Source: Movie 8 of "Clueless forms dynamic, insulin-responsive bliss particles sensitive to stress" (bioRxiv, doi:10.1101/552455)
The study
The authors use fixed and live imaging of Drosophila ovarian follicles to ask how cytoplasmic particles of Clu, a ribonucleoprotein linked to mitochondrial function, and the mitochondria themselves relate to nutrition, insulin and oxidative stress. A follicle contains germ cells (nurse cells and an oocyte) surrounded by somatic follicle cells.

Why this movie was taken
It is part of the oxidative stress experiments. A living follicle dissected from a clueless CA06604 female (Clu tagged with GFP) is cultured and exposed to hydrogen peroxide (1 µM in the methods; the exact moment of addition is not stated). The single grey channel shows TMRE, a cell-permeant dye that preferentially accumulates in mitochondria with high membrane potential; Clu-GFP is not the signal described for this movie. Spinning disk microscope, 60x, one frame every 15 s for 20 min; the printed clock runs from 00:00 to 20:00. Scale bar 40 µm.

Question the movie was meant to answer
What, if anything, happens to the distribution and TMRE labelling of mitochondria in the germ cells during exposure to hydrogen peroxide?

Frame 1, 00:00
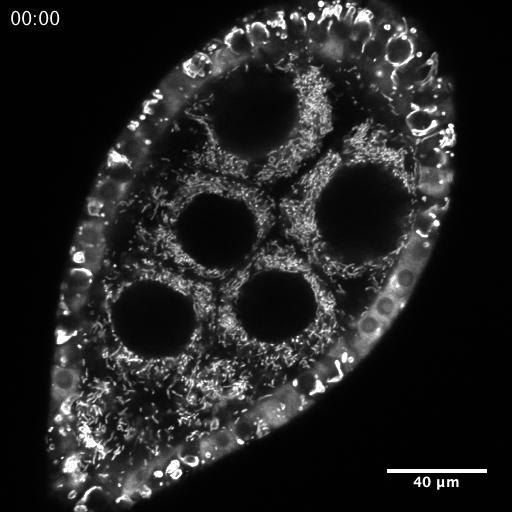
Nurse cells are feeding a growing egg here: these polyploid germ cells make RNA, proteins and organelles and pass them through cytoplasmic bridges to the oocyte, while an epithelium of somatic follicle cells encloses them. Mitochondria power this work by pumping protons across their inner membrane, and TMRE, a positively charged dye, accumulates according to the resulting potential. Peroxide can damage respiration, open the permeability transition pore or alter mitochondrial fission and transport, so the test is whether germ-cell mitochondria lose dye, change shape or move.

At this point the nurse-cell mitochondria are polarized and spread through the cells, though not evenly. Individual short rods and threads hold TMRE against a dark cytosol and pack around each of the five large, unlabelled nuclei, already as a one-sided crescent at the upper one, thinning toward the cell borders. Toward the narrow end they form two looser groups with a sparse gap between them; I cannot tell whether that region includes the oocyte.

The follicle cells are less uniform. Some hold very bright rings and clumps, while neighbours show diffuse dye around a darker nucleus, which probably means their mitochondria have lost potential and released it. A companion follicle of the same study, dyed but given no peroxide, shows the same mosaic, so peroxide is not needed for it. Since the moment of addition is unstated, this frame may not be an untreated baseline.

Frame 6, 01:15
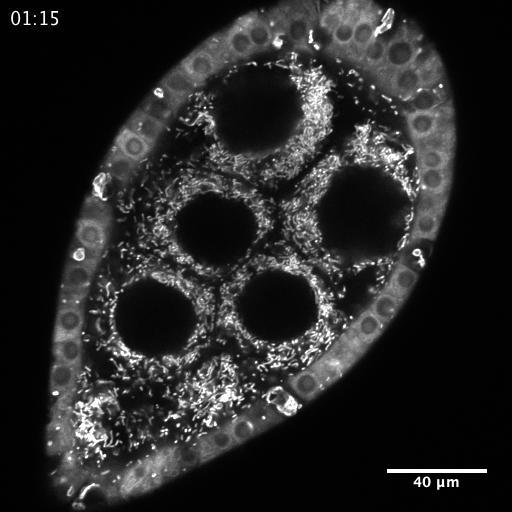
The follicle cells are depolarizing, cell by cell and within one or two 15 s frames, while the germ cells keep their mitochondrial potential. Most bright rings and clumps in the epithelium give way to diffuse cytosolic dye around darker nuclei by 00:30; a cluster at the broad end holds out until about 00:45. Loss of dye from cells that had held it argues against uneven loading. Scattered cells briefly light up again, one for about a single frame, so some depolarization is reversible. That suggests whole-cell flickering, probably transient permeability-transition opening; in TMRM-loaded myotubes, illumination alone drives such cycles of dye release and re-uptake (PMC4244163).

Nurse-cell mitochondria remain distinct rods and threads, so they have neither released their dye nor obviously fragmented. They are about a tenth brighter than at 00:00, but they are no more clumped: the share of cytoplasm without mitochondria has not changed. Brightening could mean higher potential, or uptake of dye freed by the follicle cells.

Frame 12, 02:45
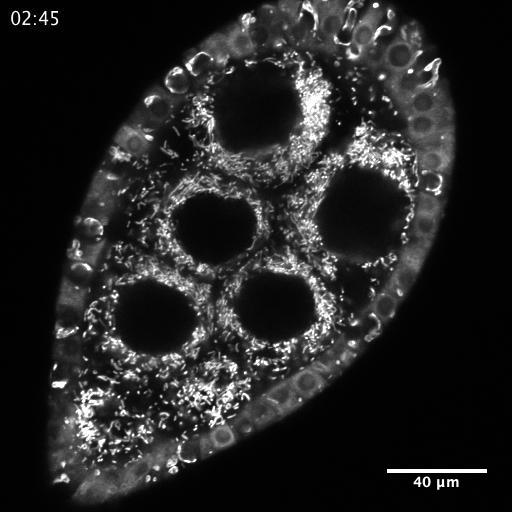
The follicle cells are now cycling between depolarized and polarized states rather than failing for good. More of them hold bright crescents and rings of mitochondria beside a darkened cytosol, so the dye has been drawn back into the organelles. The set of bright cells changes from frame to frame: one at the broad end stays polarized from about 01:45 to 02:15, then releases its dye by 02:30. Some neighbours are out of step while others light up in small groups, so mitochondria are coupled within each cell and perhaps loosely between a few. Reversible pore opening fits. In the study's dyed follicle without peroxide, follicle cells also switch between bright mitochondria and diffuse dye within 50 s, so this cycling is not by itself a sign of peroxide; light, dissection or dye load can suffice.

Nurse-cell mitochondria stay polarized and brighten further, especially in dense patches beside the nuclei. At the narrow end they keep their length, and only a few small loops appear. The clusters there persist without clearly tightening.

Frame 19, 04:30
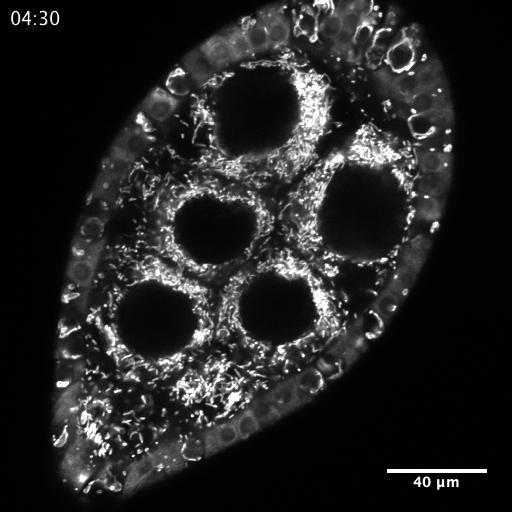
The nurse cells are taking up or retaining more TMRE, and their dense patches brighten most, without depolarizing. Their mitochondria are about a fifth brighter than at 00:00 and the germ-cell signal as a whole is up by about a third, so the patches are not made simply by moving a fixed amount of dye together. The crescent on the upper nucleus, the compact cap on the right-hand nucleus and the patches beside the lower nuclei stand out more sharply, and the narrow-end group beneath the two lower nuclei looks like a bright tangle. The sparse gap beside that tangle was already there at the start, and mitochondria-free cytoplasm has not increased, so gathering by transport or tethering remains unproven. Dye released by the follicle cells probably supplies some of the brightening. Long threads persist in the tangle, so there is no clear fission yet.

The follicle cells keep cycling. One broad-end cell regains polarized mitochondria at 03:00–03:15, has released its dye by 03:30, and recovers by 04:15. Its mitochondria can therefore still be energized, and dye loss here is not yet death. The germ cells, under the same illumination, show no such swings, so the two cell types probably differ in dye load, pore sensitivity or antioxidant capacity.

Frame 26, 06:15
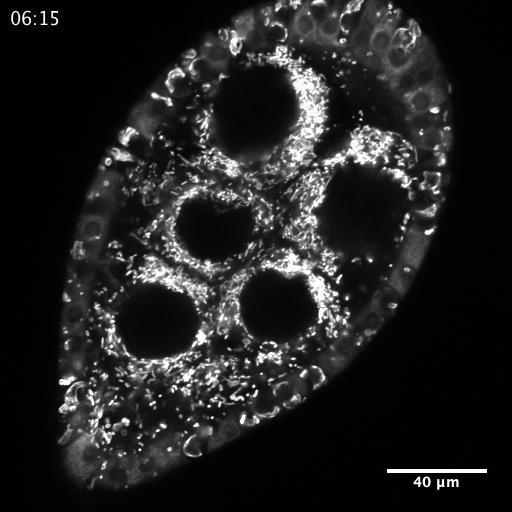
The nurse cells are keeping their mitochondria polarized while the distribution around some nuclei becomes more uneven. Beside the upper and right-hand nuclei the dense crescent and cap persist, while the rim along the lower side of the right-hand nucleus thins to scattered dots. At the narrow end, the tangle loosens from about 05:00, and short rods, dots and a few small rings now occupy the space around it. Its long threads are fewer, so fission, shortening or swelling becomes plausible, although mitochondria may also be leaving the focal plane: the narrow end of the whole follicle has drawn in by at least 6 µm since the start, so its germ cells are shifting or settling.

The follicle cells show that neighbours can switch together. A patch of broad-end cells is polarized at 05:30–05:45, then releases its dye between 06:00 and 06:15, while adjacent cells along the upper left wall and near the narrow end regain bright mitochondria. Calcium waves are known to pass between follicle cells through gap junctions (PMC5256874), so a local signal such as calcium or reactive oxygen may link them, or they may simply share a threshold.

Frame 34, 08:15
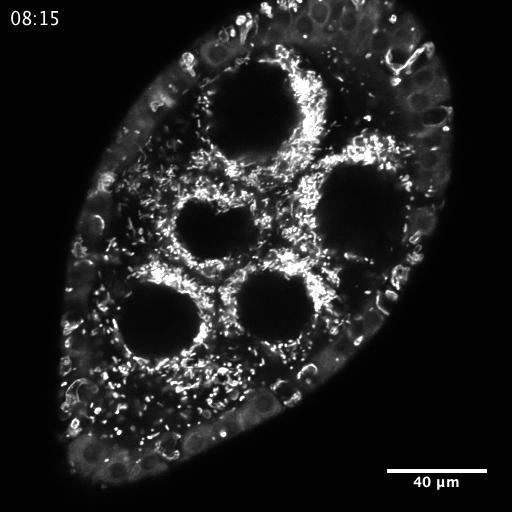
The nurse cells are keeping their mitochondria polarized while the organelles at the narrow end become shorter and rounder. Threads and curved rods persist there until about 07:30, but by 08:00–08:15 most are short rods, dots and small rings, still bright with TMRE; their length-to-width ratio has dropped from about 2.2 to 1.8, while mitochondria between the central nuclei have changed little. This favours local fragmentation or rounding before complete loss of potential. Fission could do it, but uncoupled mammalian mitochondria also shorten into ring-like spheroids without fission (PMC5762872); no single division can be followed here, and threads could be leaving the focal plane.

Distribution is becoming more lopsided around individual nuclei: the left rims of the upper and lower-left nuclei thin, while dense patches persist on their opposite sides. The central nucleus also becomes more deeply notched, perhaps as crowded cytoplasm or cytoskeleton presses on it.

The follicle cells are still cycling. A broad-end group regains polarized mitochondria from 06:30 to 07:30, and most have released their dye by 08:00. Apparently the same cell at the narrow tip is polarized at 07:00, depolarized at 07:15, polarized at 08:00 and depolarized again at 08:15, so recovery remains possible after repeated collapses.

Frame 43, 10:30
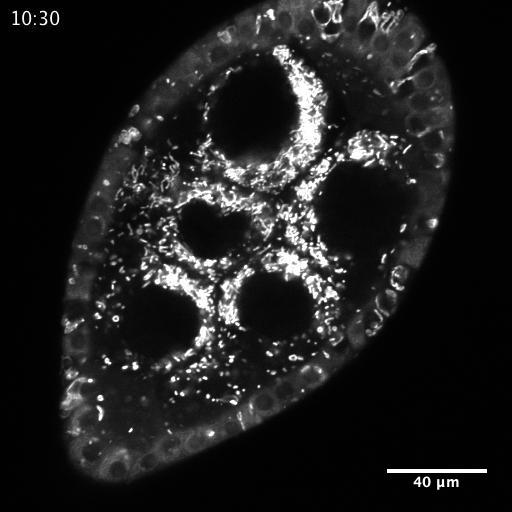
The nurse cells are losing TMRE-bright mitochondria from their outer cytoplasm, while those facing neighbouring nurse cells remain densely packed and polarized. The narrow end thins from about 07:00, and the cytoplasm at the tip is nearly empty of bright mitochondria by 10:30, though the part beneath the lower-right nucleus still holds many; the outer rims of the lower-left and right-hand nuclei are also largely bare. The remaining crescents persist but do not grow by a matching amount, so inward transport alone may not explain the loss. Some mitochondria may have depolarized and vanished from view, or left the focal plane, so I can no longer say that all germ-cell mitochondria keep their potential.

At the narrow end, survivors are mostly dots, short rods and distinct rings, strengthening the case for rounding or fragmentation. In mammalian cells an uncoupler turns tubular mitochondria into ring-like spheroids within minutes (PMC5762872), so this shape could accompany a failing potential.

The follicle cells still cycle: many broad-end cells are polarized together around 09:00–09:45, then partly release their dye, and tip cells recover at 09:45–10:00 before losing it again by 10:30.

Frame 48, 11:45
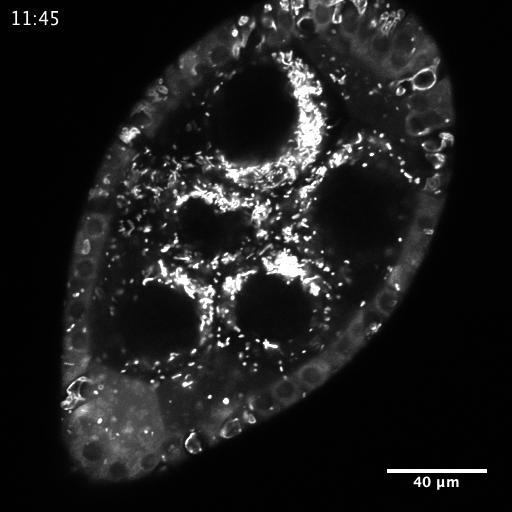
A whole germ cell at the narrow end now appears to be depolarizing. Diffuse TMRE rises faintly in its cytosol at 10:45, is plain by 11:00, peaks near 11:30 at roughly three times its earlier level and remains at 11:45, with only scattered bright dots left. The signal stops at a straight border with the neighbouring germ cell, so this is a cell-wide release of dye, probably including mitochondria above and below the focal plane. That makes depolarization a better explanation for the earlier emptying here, and weakens my contrast between resistant germ cells and flickering follicle cells. Germ cells share cytoplasmic bridges, yet this collapse has not spread at once. Permeability-transition opening is a likely mechanism, but peroxide and light remain unseparated.

At the opposite, broad end, a germ cell lying between the upper nurse cell and the follicle wall has also become mildly hazy, ending at a sharp border with the darker upper cell. It may be the oocyte or another nurse cell cut away from its nucleus; some of its haze could be glow from the epithelium.

The other nurse cells are losing polarized mitochondria even from their dense patches: the right-hand cap thins to a line of dots and the facing rims of the two lower nuclei begin to thin, while the lower-right cap and the upper crescent persist.

Follicle cells still cycle; tip cells repolarize at 10:45 and 11:30, releasing dye after each.

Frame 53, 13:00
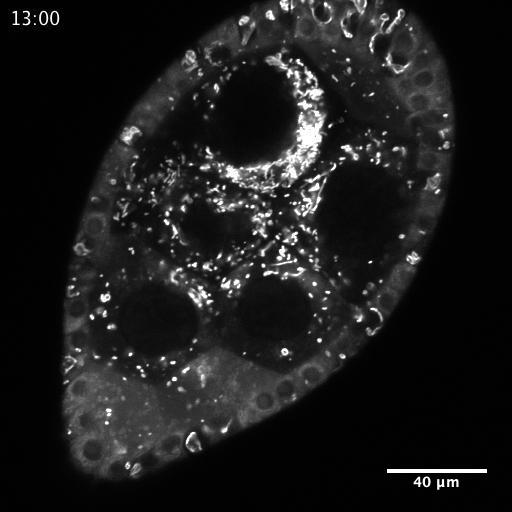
Depolarization has now reached a second germ cell. Beside the narrow-end cell that collapsed first, diffuse TMRE begins to rise in the neighbour's cytosol around 12:15, is plain by 12:30 and nearly matches the first cell by 13:00, leaving scattered dots and a small fading cluster. Its sharp borders with the two lower nurse cells show that the release is again cell-wide. The delay of roughly 90 s fits a signal, or dye itself, passing through a cytoplasmic bridge, but a slightly higher threshold in the second cell would look the same.

The lower-right nurse cell may be next: the dense cap on its nucleus lasts until 12:45, then is mostly gone at 13:00, leaving a few long threads in slightly hazier cytosol. That speed suits dye loss better than transport, though a focal shift could contribute. Mitochondria also thin around the central nucleus, while the upper crescent remains polarized. Small rings persist around the lower nuclei.

Follicle cells still cycle; tip cells repolarize at 12:00–12:15 and mostly release their dye by 12:30.

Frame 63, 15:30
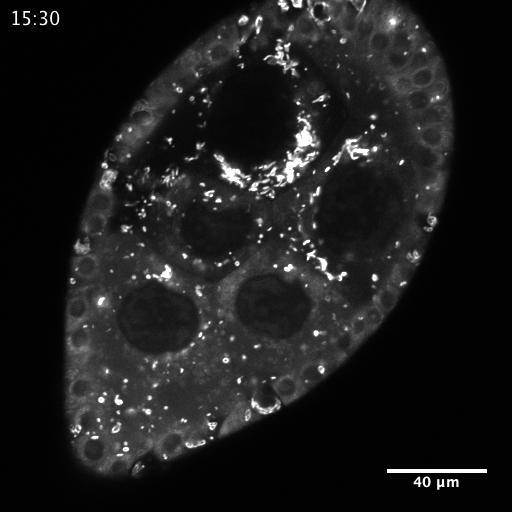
Depolarization is spreading through the nurse cells, mostly from the narrow end toward the broad end. Both lower nurse cells release TMRE almost together: diffuse dye is visible by 13:30 and approaches the level of the narrow-end cells by 14:15, so the earlier sharp borders fade and the unlabelled nuclei stand out. The central nurse cell follows more slowly, losing most of its perinuclear mitochondria and turning hazy by 15:30; the right-hand cell shows only a faint rise. This cell-by-cell order fits a signal spreading through cytoplasmic bridges, though a graded exposure or threshold would also produce it. It is not a simple sweep, because the broad-end germ cell beneath the follicle wall grew mildly hazy early and has about twice its starting haze by 14:15, while the upper nurse cell next to it is still dark.

The upper nurse cell holds out, but its crescent has thinned and broken. Many survivors elsewhere are dots and small rings. Bright ones are more numerous at the narrow end than at 13:00, suggesting that a minority have repolarized, or drifted into focus.

Broad-end follicle cells still cycle, with bright mitochondria at 14:15–15:00 and mostly diffuse dye by 15:30.

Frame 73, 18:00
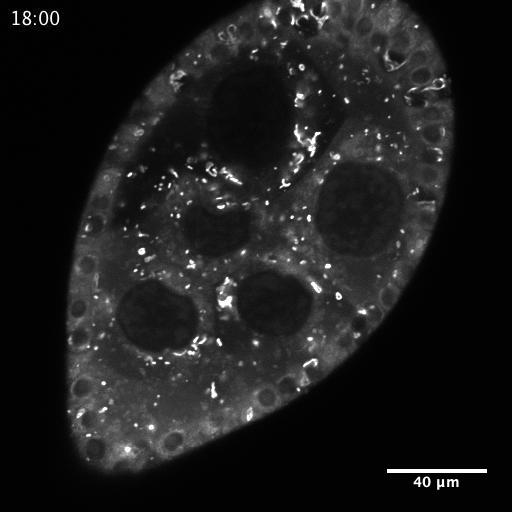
The wave of depolarization has now taken the right-hand nurse cell: diffuse TMRE rises in its cytosol by 16:00–16:15, first stopping sharply at the border with the upper nurse cell, and its unlabelled nucleus stands out by 16:45. The upper cell is failing differently. Its crescent shrinks steadily to a few fragments by 18:00, yet its cytosol stays comparatively dark, so its mitochondria may be depolarizing a few at a time, with dye escaping slowly, or leaving the focal plane.

The depolarized germ cells still contain mitochondria able to hold potential. Bright groups appear briefly beside nuclei: a long strand along the right-hand nucleus at 16:00, threads at the lower-right nucleus at 17:15 that are gone by 17:30, then a cluster on that nucleus's other side at 18:00. This suggests local, short-lived repolarization, although drift through focus could mimic it. Such threads also show that fragmentation is incomplete.

Follicle cells keep cycling, with many broad-end cells polarized at 16:00–16:45.

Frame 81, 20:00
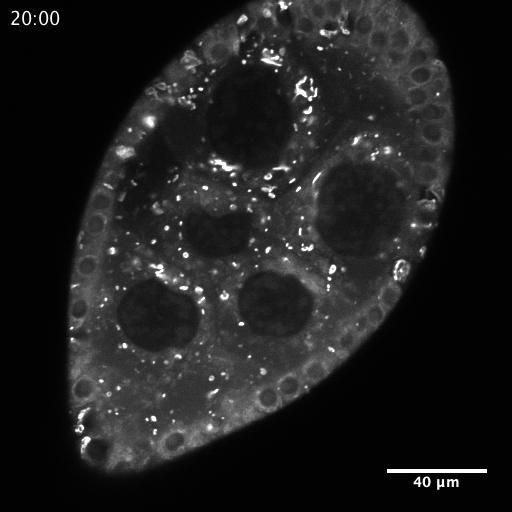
The germ cells end the movie mostly depolarized, but small groups of their mitochondria keep regaining potential. The cluster between the two lower nuclei persists at 18:15 and is largely gone by 18:45. A long thread shines along the right-hand nucleus at 19:00 and is lost by 19:15, and another group lights the lower-right nucleus at 19:45 but not at 20:00. Such rapid turnover suits local pore flickering better than transport, though drift through focus remains possible.

The upper nurse cell is now releasing dye too. Its crescent is nearly gone at 19:15, and its cytosol has become nearly twice as hazy since 18:00, though still about half as bright as in the cells that failed earlier. Bright rods and threads return around several sides of its nucleus by 19:45–20:00, but this recovery is small beside the lost crescent. A wedge of germ-cell cytoplasm against the upper left follicle wall stays darker still, with a sharp lower border, so the collapse has not reached every germ cell in view.

The follicle cells still cycle: one near the narrow tip is polarized at 18:15 and 19:45 and diffuse at 20:00. Both tissues therefore keep some mitochondria that can be energized after 20 min, by respiration or by the ATP synthase running in reverse. Dots and rings dominate among the germ-cell survivors. The study's peroxide-free dyed follicle shows follicle-cell cycling but is far too short to test the germ-cell collapse, so peroxide and light remain unseparated for that.

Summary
Nurse cells supply the growing oocyte, and their mitochondria hold TMRE only while they keep a membrane potential. At 00:00 the germ cells carried polarized rods and threads around every nucleus, already unevenly. Most follicle cells lost their dye within the first 30 s, then cycled between polarized and depolarized states until 20:00. Germ-cell mitochondria first brightened by about a fifth by 04:30, without measurable clumping, and became shorter and rounder at the narrow end by 08:15. From about 07:00 the narrow end, then other outer cytoplasm, emptied of polarized mitochondria. Diffuse dye then filled one narrow-end germ cell (10:45–11:00), its neighbour (12:15–13:00), both lower nurse cells (13:30–14:15), the central cell (by 15:30) and the right-hand cell (16:00–16:45). A broad-end germ cell beneath the follicle wall grew mildly hazy from about 10:00–11:00. The upper cell lost most of its crescent by 19:15 and was releasing dye by 20:00, while a wedge against the upper left wall stayed dark. Small groups elsewhere briefly regained potential. Permeability-transition opening may underlie both the follicle-cell cycling and the germ-cell wave, but the dye does not identify the mechanism.

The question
The movie answers this partly. Germ-cell mitochondria become patchier mainly between 05:00 and 10:30, and most lose TMRE labelling by 20:00. The rise of diffuse dye inside sharp cell borders at 13:00 makes depolarization clear, because focal drift would not produce it. True clustering is not shown: dense crescents brightened and persisted while mitochondria elsewhere vanished, which selective loss of dye explains as well as gathering does, and the narrow end also shifted by at least 6 µm. Survivors are mostly dots and rings, consistent with rounding or fragmentation. Cause remains open. The time of peroxide addition is unstated, and illuminated dye can itself depolarize mitochondria (PMC4244163). In the study's companion movie of a dyed follicle without peroxide, follicle cells cycle in the same way and nurse-cell mitochondria also sit in dense one-sided patches; only 49 s of it could be compared, too short to test the later germ-cell collapse.

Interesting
1. Germ cells depolarize in sequence, mostly from the narrow end toward the broad end, with an early mild haze in one broad-end cell as the exception. A signal may pass through cytoplasmic bridges, or thresholds may be graded. The order is clear; the route is a guess. Map the bridges, image calcium and reactive oxygen, and trigger one cell by local illumination.

2. Follicle cells cycle repeatedly while germ cells hold out for about ten minutes. Their pore sensitivity, antioxidant capacity or dye load may differ. I am confident of the timing difference, not its cause, and the cycling does not require peroxide. Vary light and TMRE dose with and without peroxide for 20 min, and reduce antioxidant enzymes in each tissue.

3. Ring-shaped mitochondria are seen before and during collapse, and small groups later repolarize. Rings may be swollen or curled organelles that resist depolarization, or simply the survivors left visible; uncoupled mammalian mitochondria form ring-like spheroids without fission (PMC5762872). I am moderately sure of the rings and less sure of local recovery. Add a potential-independent matrix marker, image in three dimensions, and reduce Drp1 to see whether rounding needs fission.

